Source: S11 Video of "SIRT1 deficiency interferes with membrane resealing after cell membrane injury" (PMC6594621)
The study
The authors study muscle-specific SIRT1 knockout mice, and use a laser to injure the plasma membrane of cultured mouse C2C12 muscle cells, with or without SIRT1 inhibition or knockdown, to test whether SIRT1 has a role in membrane repair.

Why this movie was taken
It is the control (PBS, no inhibitor) for C2C12 cells differentiated into myotubes; a companion movie shows myotubes treated with the SIRT1 inhibitor nicotinamide. The green signal is FM1-43, a membrane-impermeable fluorescent dye present in the medium, used to follow dye entry into cells after injury. The red mark near the centre is the laser injury point. A 1 x 1 µm area was irradiated at 405 nm, five times (about 20 s in total). Single panel, confocal microscope, 100x oil objective. By the methods, images were taken every 5 s for 20 s before injury, around the irradiations, and every 5 s for 4 min afterwards. No clock or scale bar is visible in the frames supplied.

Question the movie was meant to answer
Does the dye signal in a control myotube change after laser injury, and if so where, when and for how long?

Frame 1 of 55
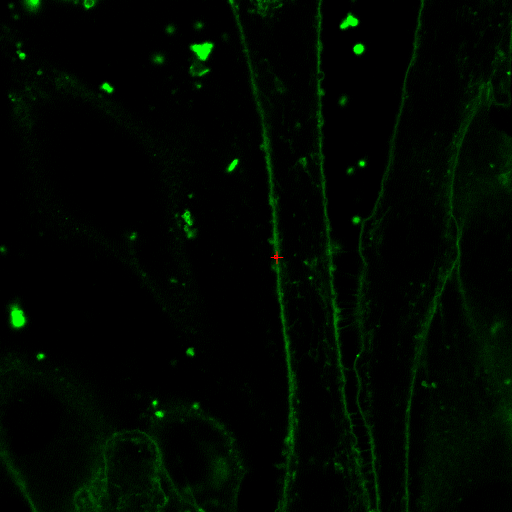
These are C2C12 myotubes, long multinucleate muscle cells formed by fusion of myoblasts. Each is enclosed by a plasma membrane that keeps millimolar calcium outside and submicromolar calcium inside. FM1-43 fluoresces weakly in water but strongly once inserted into lipid. Because it cannot cross an intact bilayer, it marks the outer leaflet until a breach lets it reach the abundant internal membranes. In other work on muscle, calcium entering through a wound recruits dysferlin, annexins, MG53 and vesicles, which help reseal it within seconds to a minute or so. The laser will test how well this untreated control cell limits dye entry, as a baseline for the SIRT1-inhibited myotubes.

For now the target myotube appears intact. FM1-43 traces its two long edges as thin, continuous lines, and the injury mark sits on one of them with no dye build-up beside it. The cytoplasm between the edges is mostly dark, with scattered puncta that are probably endocytosed dye or surface folds. Fine processes, probably filopodia or retraction fibres, bridge the gap to the neighbouring myotube. The cell in the close-up is only faintly outlined around a dark interior, probably because its membrane lies out of focus. The brightest clumps are probably dye-laden debris and membrane fragments, so they should not be read as wounds.

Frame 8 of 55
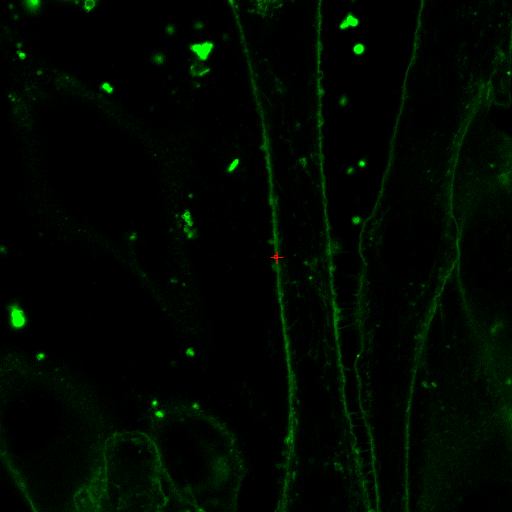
The laser has now struck the target myotube, and FM1-43 at the mark has fallen rather than risen. Between frames 5 and 6 the membrane there loses abruptly a little over 40% of its signal, and more than half at the very centre. The loss fades smoothly along the edge, over a stretch several times wider than the marked square. Membrane further along the same edge dims only slightly, and the opposite edge hardly at all, so this is not a focus shift. The likeliest cause is photobleaching of dye already in the outer leaflet. By frame 8 about half of the loss is regained, probably as unbleached dye diffuses along the membrane and fresh dye partitions in from the medium. In 3T3 cells, bleached FM4-64 also recovers, though only partly, within seconds (PMC6281678).

No dye has entered: the cytoplasm beside the mark is slightly dimmer than before, with no glow spreading inward. The edge shows no visible gap, and the cell neither contracts nor blebs. The dimming shows that light reached this membrane, but bleaching needs no rupture, so a wound is not yet demonstrated.

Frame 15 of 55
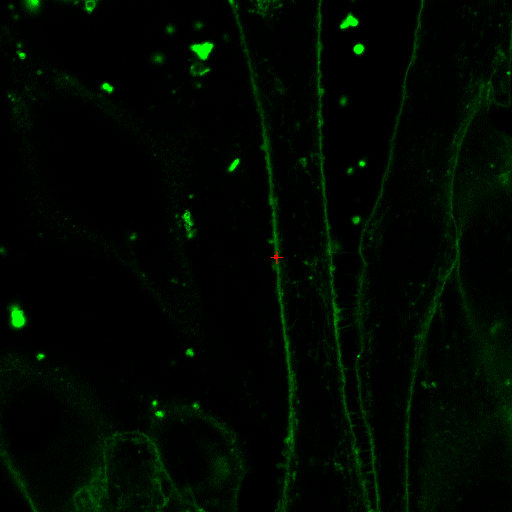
The target myotube's membrane refills with FM1-43 at the irradiated spot while its interior still admits none. Signal at the mark climbs from about three-quarters to more than nine-tenths of its starting level, fast at first and then more slowly, as expected when unbleached dye spreads in from flanking membrane and the medium. No second drop interrupts the climb, so the laser exposures that left a mark were probably finished by frame 6. On a 5 s interval, this frame is then about 45 s later.

The cytoplasm beside the mark remains a little dimmer than before irradiation. An open breach would be expected to stain internal membranes and make that region brighter, so a large, persistent hole at this focal plane is unlikely. The refilling shows a membrane whose dye can be replaced, but it is not evidence of resealing, because an unbroken bleached membrane would recover too. Rapid repair and failure to rupture both remain possible. Away from the target, a bend in the neighbouring myotube's edge eases slightly, probably through ordinary cortical movement.

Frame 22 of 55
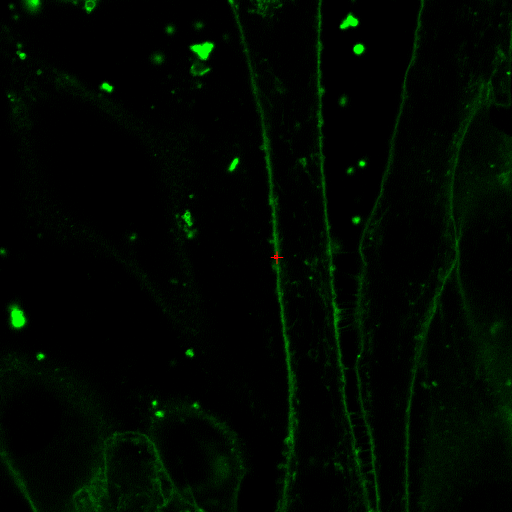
The target myotube's membrane completes its recovery at the mark: FM1-43 there returns to its pre-laser level by about frame 22, while the edge still runs without a break. The cytoplasm just inside stays slightly dimmer than before irradiation, and the small knobs beside the mark neither swell nor brighten.

If irradiation ended just before frame 6, about 80 s have passed. A small persistent breach should by now have built up stained internal membrane, so a slow leak is becoming unlikely as well as a large hole. Calcium-triggered exocytosis or patch formation large enough to add much dye-accessible membrane would probably leave a local bright spot exceeding the rest of the edge, and the mark does not exceed it. The recovery therefore fits simple replacement of bleached dye. The cell could have sealed a tiny lesion very early, or never been ruptured, and the frames do not reveal whether repair machinery was engaged.

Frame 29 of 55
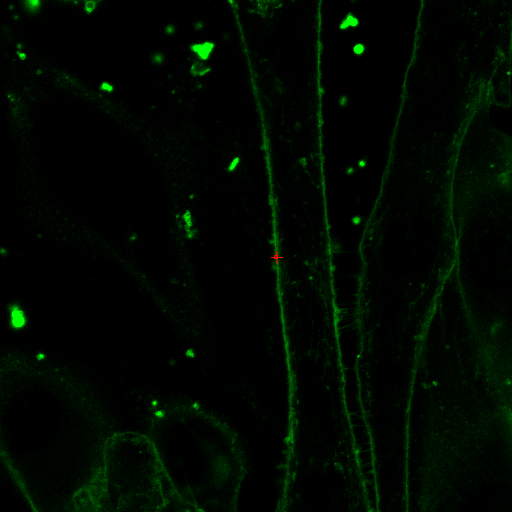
The target myotube still keeps FM1-43 out of its interior. Membrane at the mark is now a few percent brighter than before the laser, but so are untargeted stretches of both edges, which points to slow general dye uptake into membrane rather than entry through a wound. The cytoplasm beside the mark remains slightly below its starting level.

If irradiation ended just before frame 6, nearly two minutes have passed. In other muscle cells, a plateau in FM1-43 after injury indicates repair and an unabated rise indicates failure (PMC7432481); here there has been no inward rise to plateau. The steady outline near the mark also gives no sign of the local contraction that sustained calcium entry might provoke, although calcium itself is not measured. The mark covers the targeted spot, so a very small stained patch beneath it cannot be excluded.

On the myotube's far edge, among the processes facing the neighbour, a small ring-tipped bulb has formed. It could be a swollen filopodium or a small bleb, and it lies well away from the irradiated spot.

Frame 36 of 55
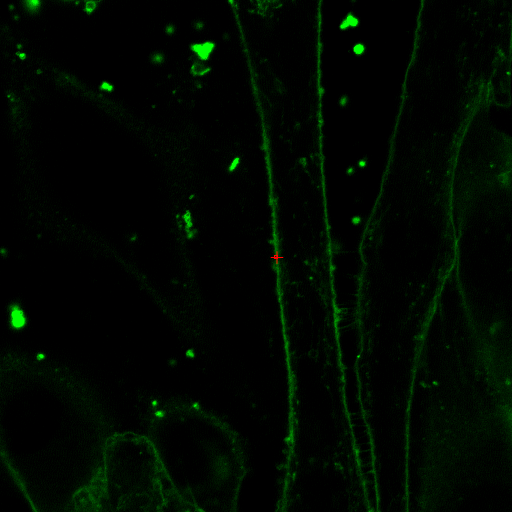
The target myotube still excludes FM1-43 from its interior, about two and a half minutes after irradiation if it ended just before frame 6. The cytoplasm beside the mark has only climbed back close to its pre-laser level. Its membrane at the mark matches other stretches of the edge, all of them brightening slowly by several percent.

This general brightening, together with the earlier refilling, means that FM1-43 remains available, so lasting dye loss is not hiding a gain. The early bleaching could have masked a very small, brief entry, but not a stain that persisted or kept growing. The clumps outside the cells, if they are membrane debris as suggested, also show how brightly exposed lipid can stain, so a sizeable pool of internal membrane reached through a wound should stand out in this plane. The barrier is therefore holding at this resolution. Whether it was broken and quickly resealed, or never opened, remains unresolved, and any role for SIRT1 depends on comparison with the inhibitor-treated myotubes.

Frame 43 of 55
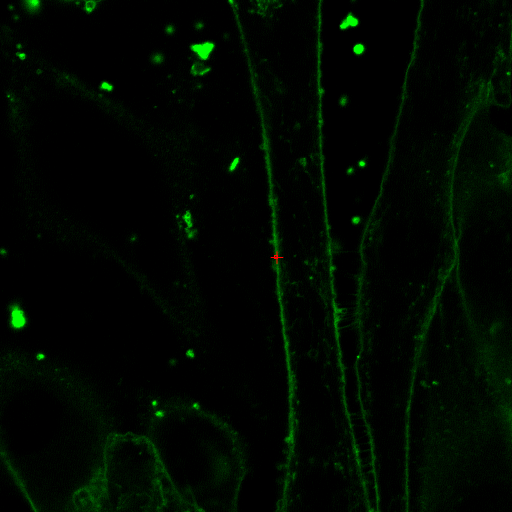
The target myotube still excludes FM1-43: the membrane at the mark matches other stretches of the edge, and the cytoplasm beside it is no brighter than before the laser, about three minutes after irradiation if it ended just before frame 6.

The lack of a lasting stain also limits what could have happened earlier. Dye that enters through a wound binds internal membranes, and a repaired lesion usually leaves a signal that has stopped growing rather than disappeared. This cell shows no such residue above its starting level, so any breach probably admitted very little dye. Wound removal by endocytosis might leave dye-filled vesicles beneath the membrane, but no new cluster of puncta appears there. On the target's far edge the ring-tipped bulb among the fine processes persists and does not spread, so it is not a growing bleb. Very early sealing and no rupture remain indistinguishable.

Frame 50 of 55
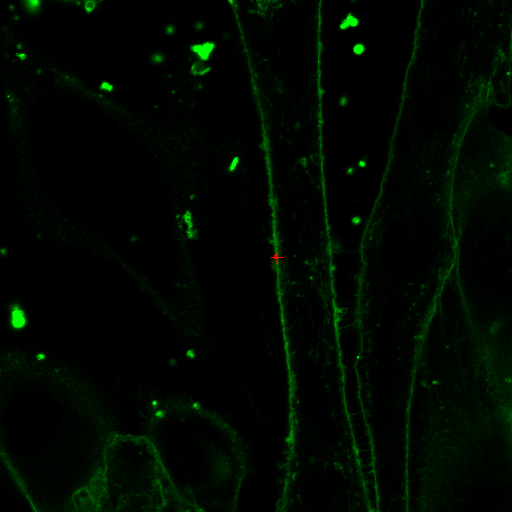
The target myotube still excludes FM1-43, with no visible change over this interval. Its membrane at the mark keeps its brightness and the adjacent cytoplasm stays at its pre-laser level, more than three and a half minutes after irradiation if it ended just before frame 6.

Untargeted stretches of the same edge and the cell's opposite edge serve as internal references. They have brightened slowly by a similar amount, roughly a tenth since the start, so the targeted edge has gone from bleached to behaving like uninjured membrane. The myotube also shows no delayed failure at the mark, such as a seal reopening or the swelling and blebbing that could follow prolonged calcium overload. If a lesion formed, its closure has probably been stable. However, this single optical plane could miss a small wound above or below it. In the companion movie, an inhibitor-treated myotube irradiated on its edge does take up dye beside its mark, so the method can breach a myotube, but this does not prove that this cell was breached.

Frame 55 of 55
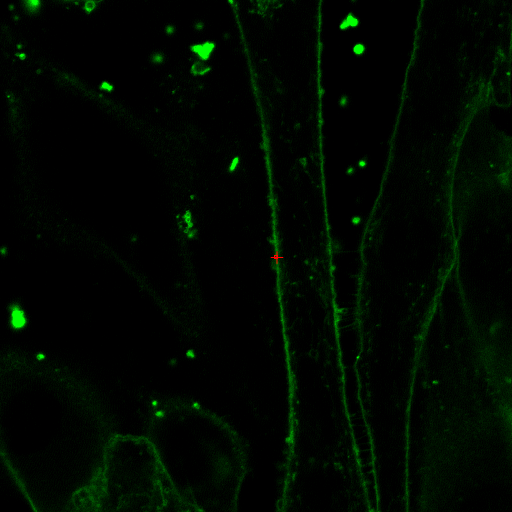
The target myotube ends the recording still excluding FM1-43, with no visible change over this interval, about four minutes after irradiation if it ended just before frame 6. The membrane at the mark is about a tenth brighter than at the start, but several untargeted stretches have gained as much, and the adjacent cytoplasm ends where it began. The signal has therefore changed in this cell, but as a loss: an abrupt local bleaching, refilled over about a minute or slightly more, with no inward rise.

The simplest reading is that the barrier held, or was restored before enough dye entered to stain internal membranes. Rapid calcium-triggered resealing would fit, and normal muscle fibres elsewhere admit little FM1-43 after laser damage (PMC4992861), but neither a breach nor any repair protein was seen here. In the companion nicotinamide movie the dye beside the mark rises severalfold and spreads through the myotube. That contrast is what a role for SIRT1 in repair predicts, but it is one cell against one cell. Replicates are needed, and SIRT1 knockdown would help exclude nicotinamide's other effects.

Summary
A myotube's plasma membrane keeps out calcium and FM1-43. The dye fluoresces once it is in lipid, so it outlines intact cells and would stain internal membranes if a wound let it in. In other muscle work, calcium entering through a wound recruits dysferlin, annexins, MG53 and vesicles to reseal it.

At the start, the target myotube has two continuous, dye-lined edges and a mostly dark interior. Between frames 5 and 6 the membrane at the mark loses a little over 40% of its signal, which times the irradiation. The loss is local, smooth and free of any visible gap, so it is most likely photobleaching. Signal regains half of the loss by about frame 8, more than nine-tenths of its starting level by frame 15 and all of it by about frame 22. That is roughly 10, 45 and 80 s after frame 6 at 5 s per frame. The mark then brightens slowly with the rest of the edge, by about a tenth at frame 55. The cytoplasm beside the mark dims slightly and only returns to its starting level by frames 36–43. The cell neither contracts nor blebs at the mark. The barrier held, or was restored before detectable staining, but repair itself was not seen.

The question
Yes, the dye signal changes, but downward. It drops at the mark between frames 5 and 6 and recovers over about a minute or slightly more; the rise afterwards is shared with untargeted membrane. No entry of FM1-43 into the cytoplasm, brief or lasting, is detected in any of the 55 frames.

The nicotinamide movie is a useful check. There the dye beside the mark first dims too, then rises from the next frames onward to about four times its starting level and spreads inward. Irradiation can therefore breach a myotube, and such entry would have been seen here. The movie answers the dye question clearly for this cell and optical plane. Entry too small to outweigh the bleaching, a tiny patch beneath the mark, or a wound out of plane could be missed. It answers only partly what the result means: rapid resealing and failure to rupture look the same. The contrast between the two movies fits a role for SIRT1 in repair, but two cells cannot establish it.

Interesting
1. A bend in the neighbouring myotube's edge, facing the target, eases gradually up to about frame 25 and then holds. A second, lower one shifts from the first frames, before the laser, and partly returns; kinks remain to the end. An adhesion or tether may have relaxed under cortical tension. The easing is clear, the cause a guess. Imaging paxillin and F-actin, with and without blebbistatin, and in unirradiated fields, would test it.

2. Fine cross-bridges span the gap between the target and this neighbour and persist to frame 55. Among them, on the target's far edge, a ring-tipped bulb becomes clear between frames 25 and 29 and stays. The bridges could be filopodia exploring a partner or retraction fibres left by separation; the bulb could be a swollen filopodium or a small bleb. I am confident they exist, but not what they are. Longer imaging with an actin reporter and z-stacks, plus myomaker staining, could distinguish these, and unirradiated fields would show whether the bulb needs the laser.

3. The arched membrane of a rounded cell region, far from the mark, gradually flattens and becomes more angular from frame 1 to 55. This might be slow cortical remodelling or a shift in height through the focal plane. I am moderately sure of the change and unsure of its cause. Z-stacks with an actin label would separate these.

